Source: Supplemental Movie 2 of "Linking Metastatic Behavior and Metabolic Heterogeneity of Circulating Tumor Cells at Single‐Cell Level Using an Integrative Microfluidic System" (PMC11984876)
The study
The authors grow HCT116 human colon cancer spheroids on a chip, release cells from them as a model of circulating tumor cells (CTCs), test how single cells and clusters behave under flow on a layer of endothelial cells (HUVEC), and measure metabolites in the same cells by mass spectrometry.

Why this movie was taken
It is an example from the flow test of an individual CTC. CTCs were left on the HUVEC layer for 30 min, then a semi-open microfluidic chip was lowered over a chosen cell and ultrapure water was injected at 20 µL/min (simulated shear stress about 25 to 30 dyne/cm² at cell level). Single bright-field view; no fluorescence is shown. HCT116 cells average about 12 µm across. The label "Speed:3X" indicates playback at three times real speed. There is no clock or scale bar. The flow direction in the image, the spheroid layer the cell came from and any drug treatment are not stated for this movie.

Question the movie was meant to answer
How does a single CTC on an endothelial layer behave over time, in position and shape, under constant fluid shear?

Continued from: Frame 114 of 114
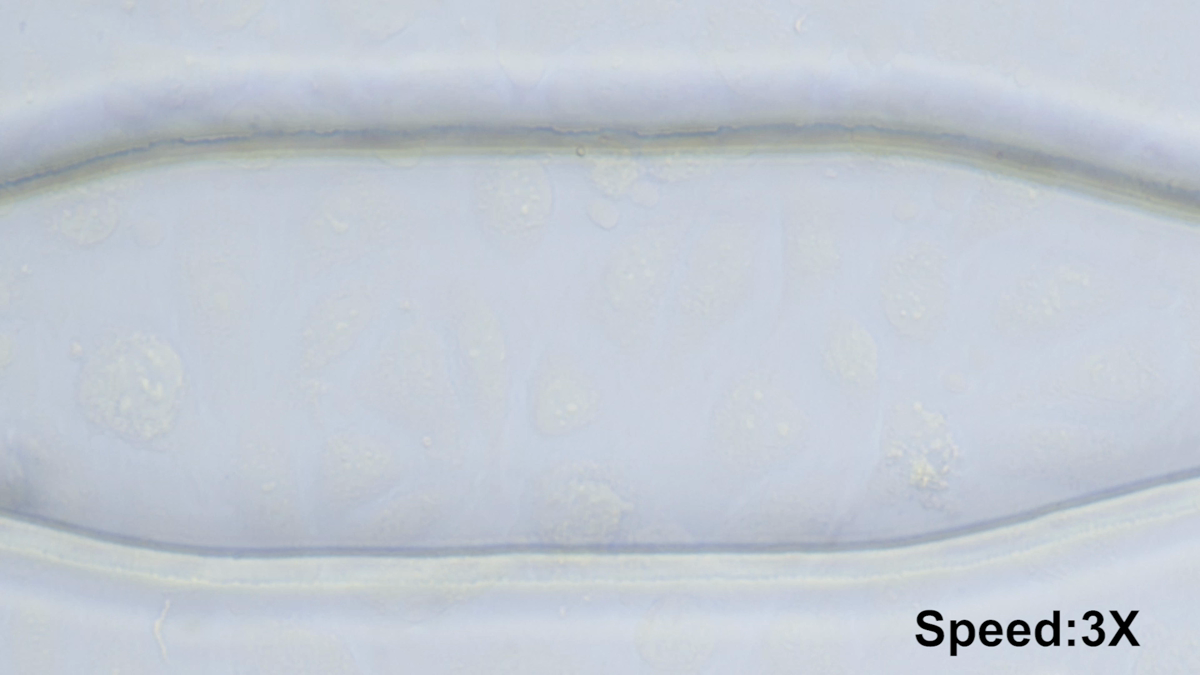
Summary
A tumor cell stays on a vessel wall only while its bonds to the endothelium outlast drag. Here a round HCT116 cell rests on HUVECs at frame 22. By frame 39 it has crept about 0.85 of its starting diameter downstream, speeding up as it goes, while HUVEC landmarks stay fixed, so its contact with the endothelium is what yields. Faster and slower phases alternate to about frame 63, probably as a few bonds break and are replaced. The cell then slows almost to a stop through frame 89. Pale knobs on its upstream flank, first visible near frame 37, become a fringe of tethers or small blebs that travels with it. It lurches at frame 94 and is gone by frame 96, probably through cooperative bond failure, and does not return by frame 114. Total creep is about 2.1 starting diameters, roughly 25 µm if average-sized.

Meanwhile the cell swells steadily, by about a quarter in width. The endothelium stays attached but blebs: a first outline appears at the wall near frame 57, several blebs are distinct by frame 76, and at least six are visible by the end. Both responses fit water uptake. Elapsed times are unknown without a clock.

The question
The movie answers this partly. The position is clear: the cell creeps downstream at varying speed (frames 22–63), nearly stalls (63–89), then detaches abruptly (between 95 and 96) without visible re-arrest. The shape changes too: it stays nearly round and never visibly spreads, but widens progressively, by 10 to 15 percent at frame 51 and 22 to 28 percent at frame 95, becomes about a tenth longer than wide from about frame 41 to 51 onward, and gains the upstream fringe. The authors title this behavior rolling–stopping–detachment. Interior texture changes before about frame 52 fit rolling, but afterward the internal mark and the fringe hold their places as the cell creeps, so no rotation is evident then. Constant shear cannot be verified, and water may have weakened the adhesion. One cell cannot represent all CTCs.

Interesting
1. The tumor cell nearly stalls before failing suddenly. A few long-lived bonds or tethers may carry the load until they break together. I am confident of the motion but unsure of the cause, since flow could vary. In rolling neutrophils, tethers bear load and breaking one makes the cell jump forward [PMC4928115], which resembles the last lurch. Tracer beads with the flow, plus integrin or CD44 blocking, would test this.

2. The upstream fringe travels with the tumor cell, so it is probably the cell's own membrane. Tethers could brake it, but small blebs are equally plausible in swelling cells. Membrane dye with high-speed side or confocal imaging would distinguish them, and actin labeling would show whether the fringe has a cortex.

3. The tumor cell swells and the HUVECs bleb, so the test measures adhesion during osmotic stress as well as shear. Distilled water causes swelling, blebs and loosened attachment in other cells [PMC7750460]. I am fairly confident of swelling and blebbing, less so of their part in release: in the authors' stable-adhesion movie, at half the flow rate, a cell widens by roughly 40 percent and stays attached, so swelling alone need not detach a cell. HUVEC nuclei also become better outlined, but focus sharpens slightly over the movie, so nuclear swelling is uncertain. Comparing water with isotonic buffer, with and without calcium and magnesium, at matched shear would separate osmotic, ionic and mechanical effects.

